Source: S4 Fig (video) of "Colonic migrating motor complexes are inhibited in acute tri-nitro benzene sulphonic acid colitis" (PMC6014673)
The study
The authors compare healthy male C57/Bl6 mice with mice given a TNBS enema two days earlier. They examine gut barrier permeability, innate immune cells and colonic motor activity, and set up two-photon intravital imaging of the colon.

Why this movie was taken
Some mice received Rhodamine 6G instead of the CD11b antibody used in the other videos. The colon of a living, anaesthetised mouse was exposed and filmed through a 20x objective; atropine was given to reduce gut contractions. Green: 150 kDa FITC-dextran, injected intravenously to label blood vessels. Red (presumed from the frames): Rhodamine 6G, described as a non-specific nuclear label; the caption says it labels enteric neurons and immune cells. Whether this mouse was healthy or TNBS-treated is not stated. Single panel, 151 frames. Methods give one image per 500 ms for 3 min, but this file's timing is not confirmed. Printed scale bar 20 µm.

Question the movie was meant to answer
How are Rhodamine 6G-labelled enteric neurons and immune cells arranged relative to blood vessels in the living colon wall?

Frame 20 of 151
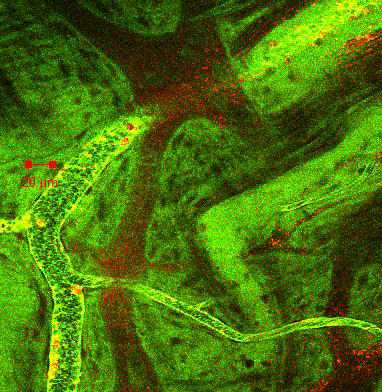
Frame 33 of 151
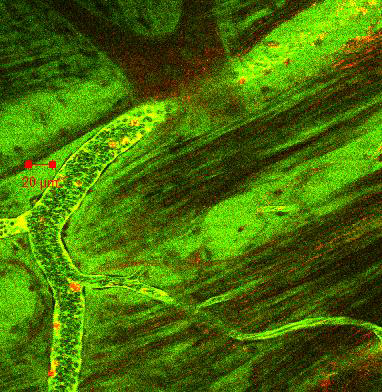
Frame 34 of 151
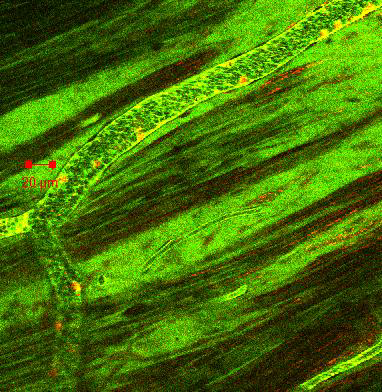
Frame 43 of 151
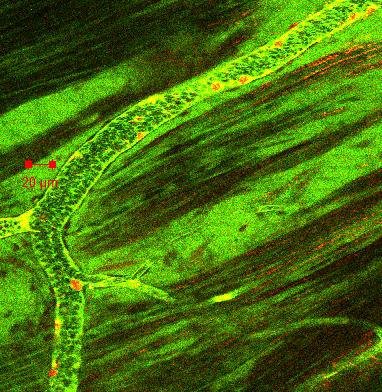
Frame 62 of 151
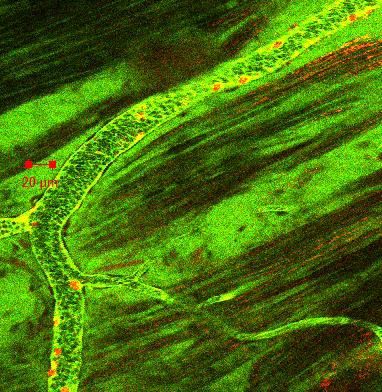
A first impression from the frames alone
A wall-associated leukocyte creeps slowly downstream, decelerates and stops, while its neighbour stays put. My notes treated the cells here as fixed. Across the sampled sheets, a cell first clear at frame 18 moves downstream by roughly 12 µm by about frame 43 and another 7 µm or so by about frame 94, then barely moves. A second leukocyte a few micrometres away stays within about 3 µm until near the end and acts as an internal reference, so whole-wall drift does not explain it. At the planned 0.5 s per frame the early creep is about 1 µm/s, far slower than the rollers passing it (20–50 µm/s). If the 151 frames span 3 min, it is nearer 0.4 µm/s. It could be very slow rolling settling into arrest, or intraluminal crawling, a behaviour known for neutrophils and patrolling monocytes. This would be a third mode of traffic between rolling and arrest. Identity across frames not sampled is inferred.

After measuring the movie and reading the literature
A white blood cell slows, creeps and stops
In one vein of a living mouse colon, one white blood cell creeps about 17 micrometres downstream with a pause and then stays put, which fits the textbook step from rolling to sticking, although crawling was not ruled out.

What could not be tested comes first: the film has no cell-type marker, no blockade and no confirmed clock, so mechanism is inference. The fast approach of the cell before about frame 14 is also not secure: without hand-set guides the backward track jumps to other objects.

The creep itself is real in 1 of 1 cell named. From frame 17 to 151 an unguided tracker gives one and the same path at four search radii, and tracking backward from frame 148 agrees. The cell moves 0.43 um per frame at frames 18-33, pauses at 48-64, advances again at 0.15 and stands still from about frame 90, a gain of about 17 um. Nerve, capillary and muscle edges shift by 1-3 pixels while the cell moves about 21. The focal plane jumps at frame 34, where the cell dims, but the path continues.

The neighbour is two cells at different depths. The shallow one is still. The deep one is nearly still during the creep but begins to move after frame 140 and by appearance leaves at the end. So "its neighbour stays put" is only partly right.

Is the creep usual? Four arrivals are clear enough to read. In two (this cell, 17 um; another, about 7 um) a creep above 5 um follows the slow-down; in two the stop is nearly abrupt. Slower advances in two further tracks partly follow tissue movement.

The best reading remains slow rolling settling into arrest, which is known biology. Depending on the clock, the early creep is 0.36-0.85 um/s, overlapping the 0.3-0.5 um/s of slow rolling in flow chambers. I lower this to about 72%, because three measurements count against a simple braking: the pause and restart, a sideways movement of up to 5.6 um, and the two abrupt stops. These keep crawling after arrest alive, most of all for frames 64-90; crawling is also known.

Neither of the paper's two other films shows such an arrival, a weak negative with no positive case in them. Figs 3 and 4, the checklist and the text passages read count stationary cells or show nerves beside vessels; none reports the creep. What is left as new is one cell's trace in a colon venule, from one mouse of unstated treatment, with a scale bar that disagrees with Fig 4.

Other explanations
1) Arrest followed by intraluminal crawling: about 22% for the creep as a whole, about 40% for the f64-90 part alone. For: pause and restart, sideways component, and a late speed of 0.15 um/frame (about 8-18 um/min depending on the clock). Against: net motion is with the flow, it ends in standstill, and no polarised shape is resolvable. The deciding tests (Mac-1/LFA-1 blockade, shape at higher resolution) cannot be run on this file. A cell following a curved wall would also give sideways motion.
2) Tissue drift or depth change as the whole cause: about 3%. Landmarks move 1-3 px, A about 21 px. It does contribute to the smaller creep of C and D.
3) One cell replaced by another: about 3%. Forward and backward linking agree over f17-148. The plane jump at f34 is the weak point: A is dimmer at f34-42 (median peak 63 against 95 before).
4) Passive push or deformation of a stuck cell by flow cannot be separated from slow rolling at this frame rate and is included in the best explanation.

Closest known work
All opened at passages only, not in full.
PMC4411303, nearest: slow rolling on E-selectin with or without ICAM-1 at 0.3-0.5 um/s in flow chambers, leading to arrest. Overlaps A's 0.36-0.85 um/s at f18-33 (range due to the unknown clock). Differs: flow chamber and cremaster, population means, no single-cell trace in the passages read.
PMC8417109: cascade of rolling, slow rolling, arrest, crawling, with integrin genetics; cremaster and flow chambers.
PMC1839892: simulated single-cell passage from rolling to firm adhesion; cites in vitro arrest within seconds.
PMC3603207: intraluminal crawling after adhesion, Mac-1/ICAM-1, scored by direction of flow; the crawling rival.
Left as new: only a single-cell trace in a colon venule. Searches aimed at colon imaging returned only the source paper for colon two-photon imaging.

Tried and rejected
First automatic linking of A swapped to N1/N2. Anchored tracking replaced it and was then tested without anchors: robust for f17-151, not robust before about f14. One run crashed. Registration patches over the venule and junction hit the search limit between unlike depth planes and were not used there. Frame differences show no repeated frames. Raw S2 creep was mostly tissue drift. Withdrawn from the first version: that several cells share the long creep (only 2 of 4 arrivals exceed 5 um), that the deceleration is smooth, that the motion is purely downstream, and that continuous roll-in from f7 is shown. A third mode of traffic is not supported as new: slow rolling and crawling are both known. An onset near f112 (s 410) could not be followed without switching tracks; other candidate onsets in the same panel (s 370, 147, 175, 205) were not clear enough to count.

